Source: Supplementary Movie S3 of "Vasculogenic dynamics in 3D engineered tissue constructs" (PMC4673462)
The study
The authors seed human umbilical vein endothelial cells (HUVECs) together with human dermal fibroblasts, in fibrin gel, onto macroporous PLLA/PLGA scaffolds. They hold the scaffolds on pins and film them live by confocal microscopy to study how endothelial cells behave in an implantable engineered tissue.

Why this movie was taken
It is part of the close-up description of individual endothelial cells in the construct. No drug treatment is mentioned for it. Green and red are most likely GFP- and RFP-expressing HUVECs mixed together, since the paper uses such a mixture to tell neighbouring endothelial cells apart; the movie's own caption does not state the colours. Fibroblasts should also be present but are probably unlabelled. Single panel; the methods describe z-stacks projected to 2D and taken at 1 frame per hour. The printed clock runs from 0 to 47 h, marked "+5 days", presumably after seeding. Scale bar 200 µm.

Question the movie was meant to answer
How do endothelial cells in the construct change shape and position over about two days, and what do the ends of any elongated structures do?

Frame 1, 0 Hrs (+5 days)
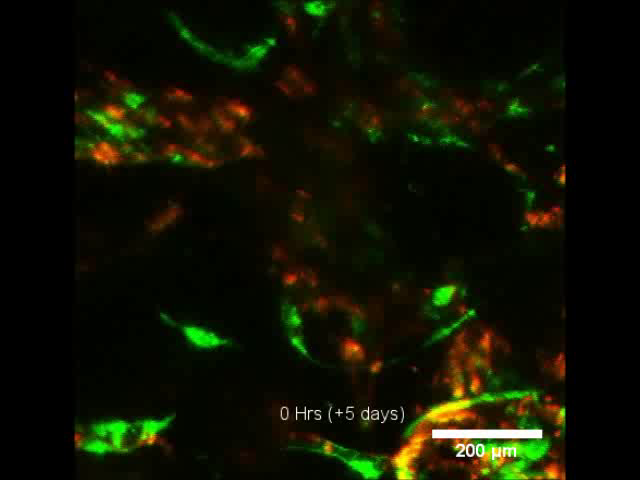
Endothelial cells here are five days into building vessels by self-assembly. HUVECs, apparently a mix of GFP- and RFP-expressing cells, share fibrin and a porous polymer scaffold with fibroblasts that are probably unlabelled. In similar co-cultures, fibroblasts supply growth factors and matrix, while endothelial cells spread, extend actin- and microtubule-supported processes, pull on the fibrin and join through VE-cadherin junctions into cords that may later form lumens. The two labels let neighbouring cells be told apart, and hourly imaging will test whether elongated cells extend, retract, migrate or connect at their ends.

At the start, the population is only partly assembled. Many cells of both labels crowd into bands and arcs, probably along scaffold struts and pore rims, with dark, sparsely occupied spaces between them that may be pores. Where the GFP and RFP signals coincide along the lower curved band, cells are probably stacked in the projection. Other cells remain single: one GFP spindle about 140 µm long tapers at both ends, and a longer, curved one bows near the top. In the close-up, a faint GFP thread runs from a crescent-shaped cell toward a straight segment opposite, passing a compact RFP cell. This could be one highly stretched cell or two cells reaching toward each other; a still frame cannot show which, nor whether any structure has a lumen.

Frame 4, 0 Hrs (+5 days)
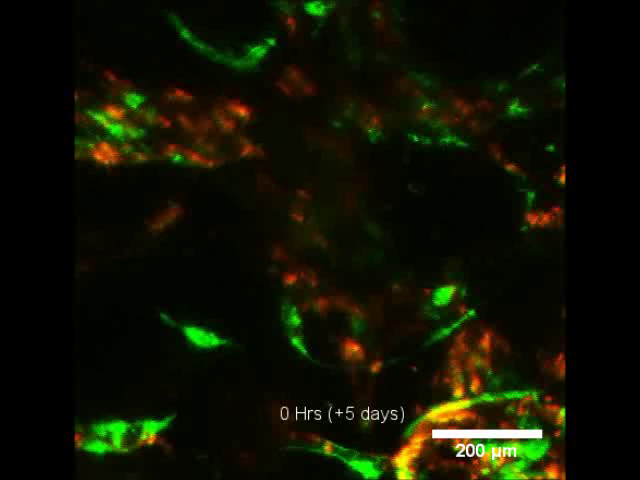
The endothelial cells show no change here, and none should be expected: the printed clock still reads 0 h, so this is almost certainly the same hourly time point shown again. The GFP spindle keeps both tapered tips in place, the curved GFP cell keeps its bow, and the faint thread between the crescent-shaped cell and the straight segment neither advances nor breaks. The RFP-rich band, probably lying along a strut, also holds its outline.

This stillness therefore says nothing about whether the cells are quiescent or anchored. In other 3D matrices, endothelial tips commonly extend and retract over minutes to hours, so real movement can be judged only once the clock advances. Whether the thread is one stretched cell or two cells meeting remains open.

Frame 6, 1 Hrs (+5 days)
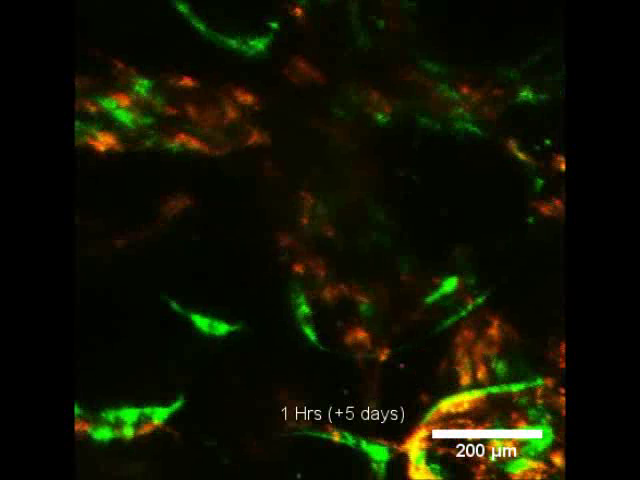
The construct as a whole has moved over this first real hour, while most endothelial cells kept their shapes and neighbours. The GFP spindle, the crescent-shaped cell, the crowded bands and the curved GFP/RFP arc all travel roughly 25-30 µm in much the same direction. Independent crawling would scatter them, so this is more likely scaffold drift on its pins, perhaps with some fibroblast-driven gel contraction. The bright GFP cell at the upper edge is carried out of view, not lost.

The compact GFP cell beside the straight segment does change relative to its neighbours. It goes from rounded to club-shaped, tapering toward the pore side over about 70 µm. It is probably sending out an actin-driven process, though a tilt of the cell or a shift in imaging depth could also reveal one.

The spindle keeps both tapered processes without clear net growth, and the faint thread persists, so its one-cell or two-cell origin remains open.

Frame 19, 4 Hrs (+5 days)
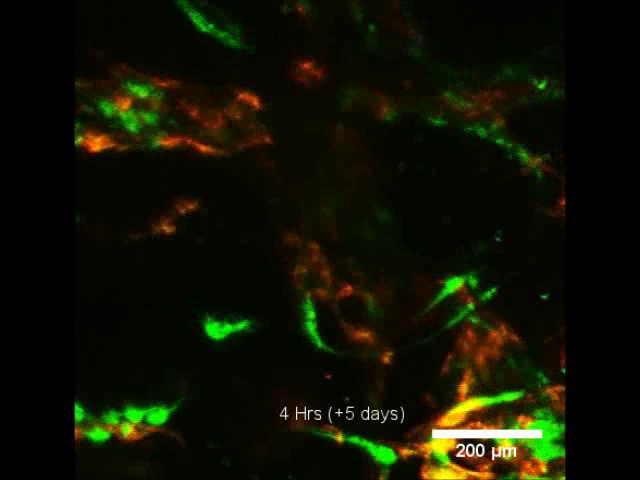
Several endothelial cells are now remodelling their ends, by retraction more often than by growth. The GFP spindle progressively pulls in one long process, losing roughly 60 µm in three hours relative to its neighbours, while the opposite process remains. It thus becomes a compact cell with one arm. Probably its adhesions to fibrin let go on that side and actomyosin drew the process in, which could precede a turn or migration, though the body has barely moved. The GFP arc beside the scaffold cluster also shortens at its free end, and GFP cells in the lower band change from a spread sheet to rounded beads, perhaps through contraction or weakened adhesion.

Meanwhile the club-shaped cell lengthens its taper by about 30 µm toward the pore, supporting true extension over a tilt. The nearby thread is clearer at the straight segment's end, perhaps thickening or coming into focus, but its link to the crescent-shaped cell remains unresolved.

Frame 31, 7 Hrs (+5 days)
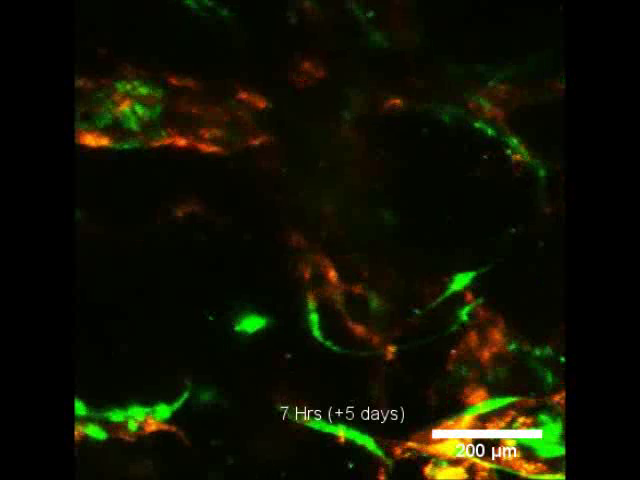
The GFP spindle has turned its retraction into migration. Its body advances about 45 µm into the one arm it kept, the rear moving further than the front, while the neighbouring crescent-shaped cell stays nearly in place, so this is not scaffold drift. The step is fastest by 5 h, when the arm is absorbed into a rounded body, leaving a small GFP fleck behind that may be a trailing-adhesion remnant. Probably the arm stayed gripped to fibrin while actomyosin pulled the rear forward.

The GFP thread now spans unbroken from crescent to straight segment, even as that segment's far end shortens into a forked knob. Tip remodelling without loss of the link suggests a real bridge, though one stretched cell or two joined GFP cells remain possible. The club-shaped cell gains a fine process opposite its pore-side taper, becoming bipolar.

The beaded GFP cells in the lower band flatten into a more continuous chain and extend a pointed end, so their rounding was reversible.

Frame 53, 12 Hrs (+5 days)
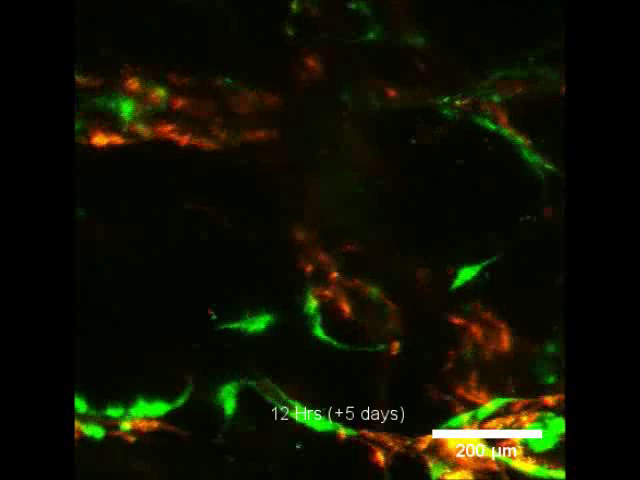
One endothelial link fails over these five hours while another seems to form. The GFP bridge gives way first at the straight segment: its knob rounds by 8 h, shrinks to a fleck by 9 h and is almost gone by 10 h. The thread then withdraws stepwise to the compact RFP cell, leaving it joined only to the crescent-shaped cell. The thread was therefore probably mostly that cell's own process, released when its far grip failed, although a second GFP cell dying or leaving focus could also explain the knob's loss. My earlier reading of a real bridge overstated its stability.

The club-shaped cell loses about 70 µm of its pore-side taper. It also draws the opposite process in to a stub by 11 h, then regrows it by 12 h, so the new polarity is a fresh protrusion rather than a process it kept. The migrated spindle nearly stops and regrows a process of about 50 µm rearward.

Near the lower band, an elongated GFP cell extends a tip by 9 h. A previously faint GFP cell brightens, probably entering the imaged depth, and by 12 h a thin arch appears to join them. Whether they form a junction or merely overlap is unresolved.

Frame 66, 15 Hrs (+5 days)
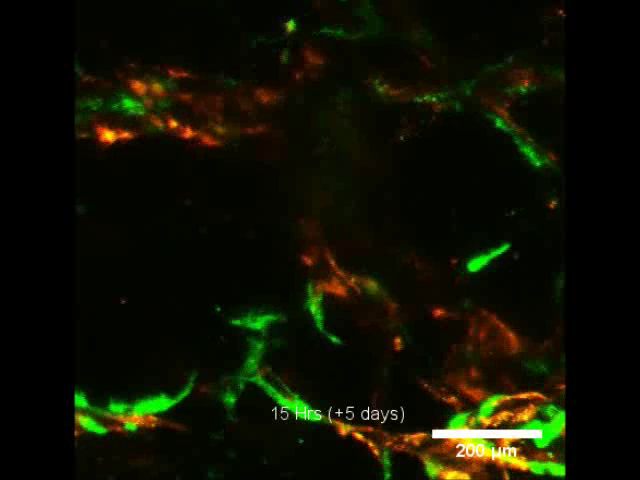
The endothelial cells are building a branch point as the neighbouring link finishes failing. From 13 h, a faint GFP stalk appears between the arch's apex and the migrated spindle, and by 15 h it is a thick connection spanning the roughly 80 µm gap. The GFP cell hanging from the arch thins as the stalk broadens, so this cell probably shifts its body and cytoplasm into a new leading process. The spindle shortens its rearward process, sends out one on the opposite side and spreads into a T over the stalk. The arch persists, favouring real association over chance overlap, though junctions and lumens cannot be seen.

The crescent-shaped cell withdraws its process by about 90 µm. The compact RFP cell stays put, so it was probably held only weakly, if at all.

The club-shaped cell rounds off its former front by 13 h, then moves toward the newly regrown process, whose tip advances as its rear follows. Like the spindle earlier, it retracts one end before migrating.

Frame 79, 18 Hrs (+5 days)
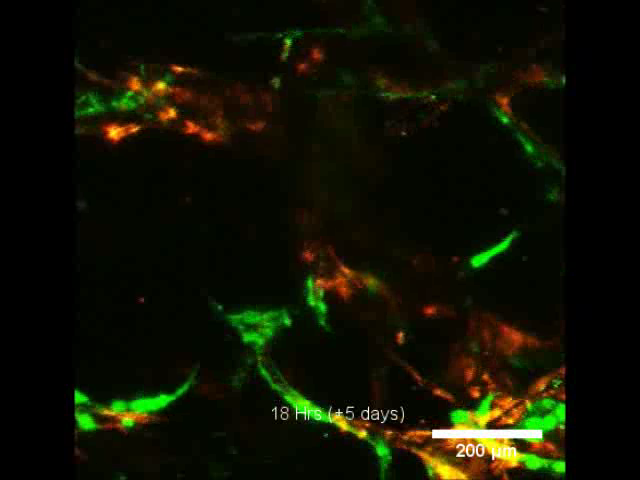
The endothelial cells turn the new branch point into a single cord instead of keeping it. The arch's free GFP leg thins from 16 h to a faint remnant by 18 h, while the stalk shortens into the T, forming a broad, triangular fan about 120 µm wide. The other leg persists and still ties the fan to the lower band. Most likely the hanging cell withdrew its rear and pulled its body into the junction, so my branch-point reading was premature. Parallel edges along the surviving cord could be two apposed processes or a tube wall; the projection cannot tell.

Nearby, an RFP cell at the lower band pushes a slender sprout about 75 µm further toward the compact RFP cell, making it roughly 150 µm long by 18 h without clear contact. The crescent-shaped cell meanwhile shortens its remaining process by about 30 µm, so this pore is losing one process while gaining another. The club-shaped cell stretches slightly as its tip gains about 20 µm and its rear hardly moves, suggesting protrusion now outpaces rear release.

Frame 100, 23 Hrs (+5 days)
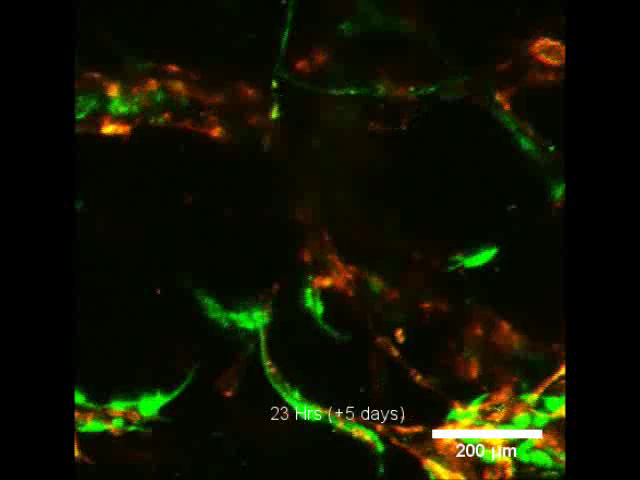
The endothelial cells keep switching direction, but the cord holds. The club-shaped cell gains a little at its tip until 19 h, then withdraws that leading process by about 60 µm and shortens. By 22-23 h forked protrusions emerge from its former rear, its second polarity reversal. Probably the front lost its grip on fibrin and actomyosin drew it in, freeing actin-driven protrusion at the opposite pole.

The fan retracts its corner nearest the crescent-shaped cell and, mostly after 21 h, stretches about 60 µm the other way into a spindle. The cord stays attached, so its cells withstand this pull, presumably through junctions. A small RFP tip pokes out beyond the fan at the cord's end by 23 h, so an RFP cell is probably extending there too.

Facing them, the crescent-shaped cell regrows a thin process of about 35 µm. The slender RFP sprout keeps its tip out toward the compact RFP cell while its bright body moves about 55 µm along the shaft and its base fades from the lower band by 22 h. It is therefore probably a whole cell migrating out behind its leading process, though lost focus could hide a thin base.

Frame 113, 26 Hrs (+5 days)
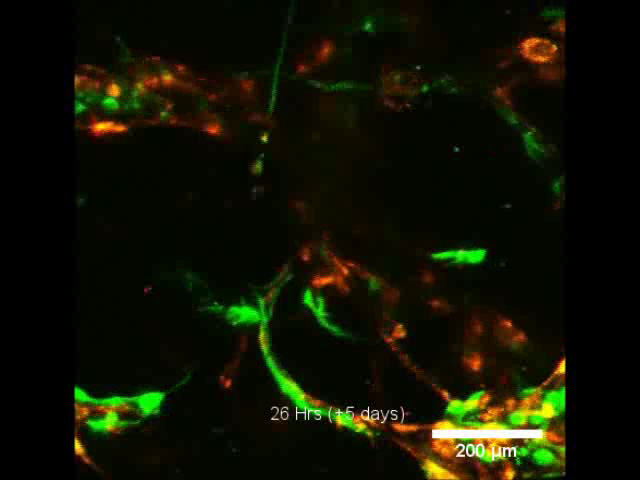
The endothelial cells are reopening routes across the pore. The slender RFP cell meets the compact RFP cell by 25 h, and RFP signal joins it to the lower band again by 26 h, either because its rear re-extended, the band sent out a process, or its base came back into view. The crescent-shaped cell's thin tip advances about 30 µm toward them, without clear contact.

The fan gives up the long arm it had just made, its body compacting against the cord, while a forked GFP/RFP process of roughly 80 µm grows from the cord's end toward the RFP cluster. RFP leads this outgrowth at first, and GFP branches fill in beside it from 25 h, so cells of both labels are advancing together. Probably the cord's anchorage lets its cells test new directions.

The club-shaped cell merges its forks into one leading process and moves about 25 µm, front and rear together, confirming the second reversal.

Above, beads carrying both labels advance about 100 µm as the straight GFP thread lengthens behind them, perhaps a migrating tip, or fragments being carried. The adjoining lateral GFP strand breaks up or leaves focus.

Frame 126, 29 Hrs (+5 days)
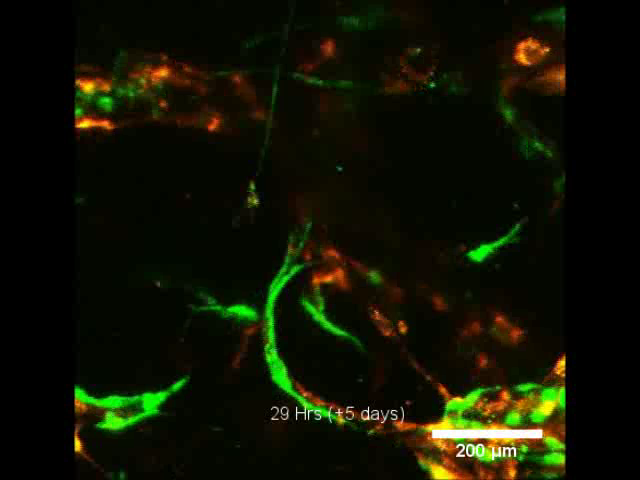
The cord's endothelial cells are now advancing as a sprout. The forked GFP end stretches roughly 90 µm toward and beside the RFP cluster, fastest after 27 h, with faint RFP lying between its tips and reaching past them. At the cord's base, GFP draws aside from an RFP strand along its outer edge. The cord is therefore probably at least two apposed cells, GFP and RFP, that can shift along each other, with the RFP partner also extending forward; a lumen remains unproven. The fan narrows where it meets the cord and looks nearly detached, so that junction may be less durable than I suggested.

The club-shaped cell reverses a third time: its pore-side taper retracts after 27 h, and its opposite end grows out about 75 µm by 29 h.

The crescent-shaped cell straightens as its thin tip thickens, still without contact. The slender RFP cell keeps its lower-band link and shifts bulk past the compact cell.

Above, the beads gather into one tip and advance with the lengthening thread, favouring migration over drifting fragments. The beaded GFP group thickens a fine process into a broad arm.

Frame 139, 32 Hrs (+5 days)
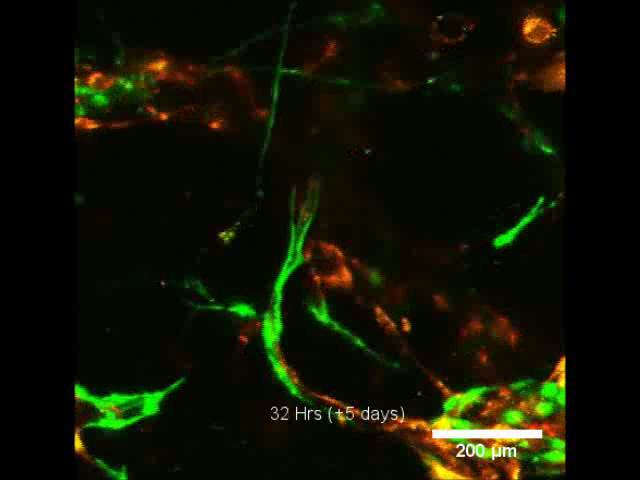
The cord's GFP cell is now migrating along with an RFP neighbour. The GFP front advances roughly 70 µm past the RFP cluster, its thick body moves a similar distance and its rear withdraws from the base, exposing RFP there. The RFP does not simply stay behind as a track: dim RFP processes lie between and just ahead of the GFP front's fine parallel tips, and after 30 h a bright RFP stretch starts to move up from the base beside the GFP body. Probably the cells hold each other through cadherin junctions, or share matrix, as they advance; which one guides the other cannot be told. The GFP side branch curving toward the cluster is drawn in by 32 h. A dim RFP cell from below the fan reaches the cord by 30-31 h.

The crescent-shaped cell resumes growth, its thin tip gaining about 60 µm toward the slender RFP cell, still without contact. Its other end stays tied to the cluster by a mixed-label stalk, perhaps its anchor.

The club-shaped cell follows its new front about 60 µm, mostly after 30 h, completing its third reversal.

Above, the bead cluster travels another 80 µm but only faint specks join it to the thread, weakening my migrating-tip reading; it may be a separate cell or fragments.

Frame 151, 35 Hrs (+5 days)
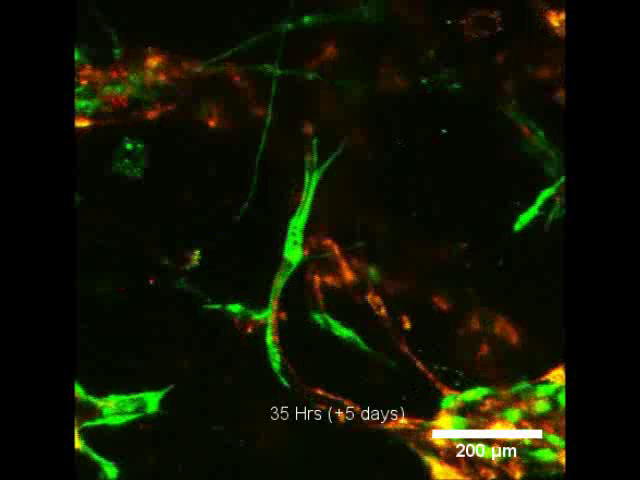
The cord's cells advance together but unevenly: the thick GFP body slides roughly 140 µm, mostly by 34 h, while the leading forked tips gain about 90 µm and the GFP rear about 50 µm. The body is probably being pulled into processes already anchored ahead. The fork is also re-chosen: its longest prong at 33 h is lost by 35 h, while a neighbour gains a side tip. RFP moves too. Its bright stretch climbs about 85 µm behind the GFP body, and an RFP tip shows slightly ahead of the central GFP tips from 33 h. The stretch between GFP body and rear thins, so the rear may be a long tail or a second GFP cell.

The fan's cell restores its near-lost contact by 34 h, elongating from a rounded body and joining that rear segment. The leading body also holds a faint side process across the RFP cluster. Small dark spots in it, seen from 33 h, could be vacuoles, but do not establish a lumen.

The crescent-shaped cell loses its clear link to the mixed-label stalk after 34 h and thickens toward its thin tip, perhaps releasing its anchor. The club-shaped cell keeps its third direction and reaches the far pore rim.

The thread lengthens about 55 µm after separating from the beads by 33 h, so the beads are not its tip.

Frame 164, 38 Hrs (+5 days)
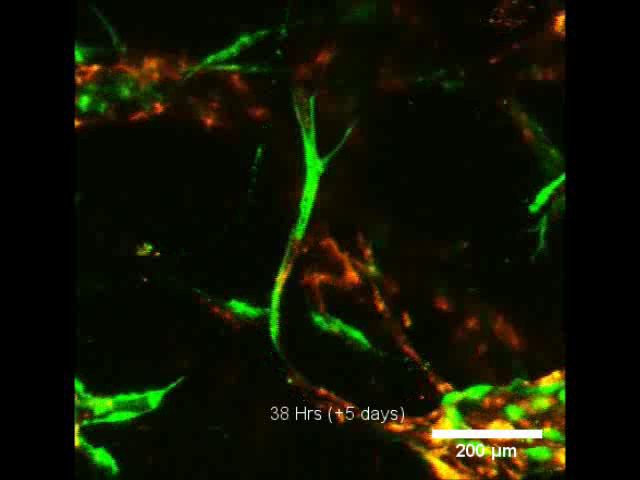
The cord's leading GFP cell has shifted from sliding to filling out its front. Its fork barely moves, but the bulging body becomes an even column reaching up to it, and the central tips extend about 75 µm, the side tip roughly half that. Cytoplasm is probably being drawn into a neck already anchored ahead. The side process across the RFP cluster is gone by about 36 h.

Behind the body, a dim GFP stretch present at 36-37 h has withdrawn by 38 h. The bright RFP stretch advances about 75 µm into this interval, while the rear GFP segment pulls its own end up more than 50 µm. This favours a train of at least three cells, GFP, RFP and GFP, moving in file, though a very thin GFP tether could persist unseen. The fan's cell shortens its outer end but keeps a narrow contact with the cord.

The long GFP thread loses its upper link by 36 h and is a beaded remnant by 38 h, suggesting breakage or degeneration, though lost focus could contribute. Across the pore, the club-shaped cell draws its rear about 40 µm onto the rim, mostly after 37 h, as its front passes out of view, while a second GFP cell there extends a finer process into the pore.

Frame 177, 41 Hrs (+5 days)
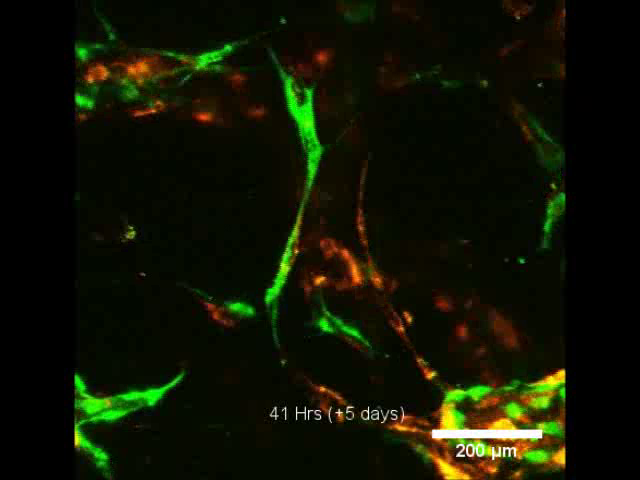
The cord's endothelial cells are moving away from their original base. The leading GFP cell pours its body into the fork by 40 h, its thick rear advancing about 100 µm. The forked base fills into a broad web, one tip gains about 90 µm toward the GFP cell on the upper scaffold cluster without clear contact, and the side process thins. Probably one branch won stronger adhesion and traction.

The cells behind follow in file. The bright RFP stretch moves up about 60 µm, and the rear GFP segment stretches its body forward alongside it while its tail thins. Their tapered ends overlap by 41 h, so the train holds together here, though junctions cannot be seen. Below the tail, the dimmer RFP strand to the base breaks or leaves focus by 39 h, and the fan's cell rounds and detaches by 41 h.

Meanwhile the slender RFP structure from the lower band grows a process of about 140 µm beside the cord, mostly by 40 h: a new route as the old one fails. The crescent-shaped cell forks toward the RFP cluster. Across the pore, the club-shaped cell has left view by 40 h, and the second GFP cell brings its body down into its finer process.

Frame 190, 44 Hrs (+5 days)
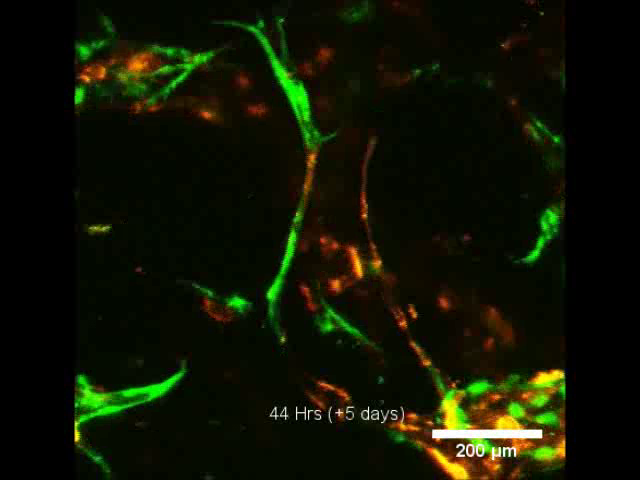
The leading GFP cell has released its grip behind and is pulling itself onto the upper scaffold. Its blunt rear barely moves, but its tail withdraws, mostly by 43 h. The RFP cell behind it moves fastest now: its bright body travels about 150 µm and closes up against the leader's rear by 43-44 h, filling the place the tail gave up. The leader and rear GFP segment are thus probably two cells with a migrating RFP cell between them, which may be drawn along through junctions or follow a cue in the leader's matrix. One front branch wins, gaining about 100 µm and curving toward the upper cluster, while the fork's web narrows and fine secondary tips remain. The side process becomes clearer at 43 h, then halves.

The GFP cell facing it draws back its tip by about 60 µm and splits into several prongs, so the two pass close by without clear contact.

The rear segment stalls, losing part of its tail, so it no longer keeps pace. The slender RFP process gains only about 30 µm, but a GFP process rises from the lower band alongside its base, perhaps starting to use it as a second track.

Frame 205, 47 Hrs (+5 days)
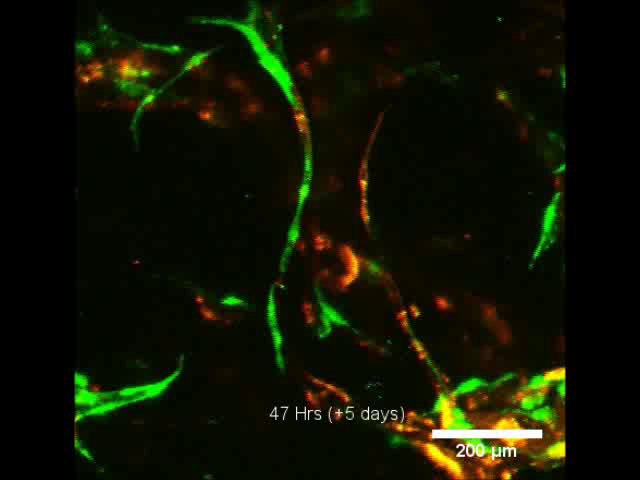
The cord's cells are parting company: the front pair pulls on toward the upper scaffold while the last cell divides its pull between two ends. The leading GFP cell draws its rear about 75 µm forward and loses its side process, while its front gains only about 40 µm, so rear release now outpaces protrusion. The bright RFP cell moves up about 95 µm and stays close behind it. Behind them, the once-stalled rear GFP segment stretches both ways and, between 46 and 47 h, separates: one part moves up behind the RFP cell and a spindle is left pointing roughly 55 µm back toward the old base. No rounding preceded this, so two cells in tandem, or a torn tail, is more likely than division.

The slender RFP process gains about 60 µm at its tip but disconnects from its base by 47 h, perhaps migrating away, though focus loss is possible. The neighbouring GFP process does not advance, weakening my second-track suggestion. On the upper cluster, a GFP cell grows one long process from its prongs into the pore.

Over two days, ends repeatedly extended, retracted and reconnected; no lasting vessel link or lumen was demonstrated here.

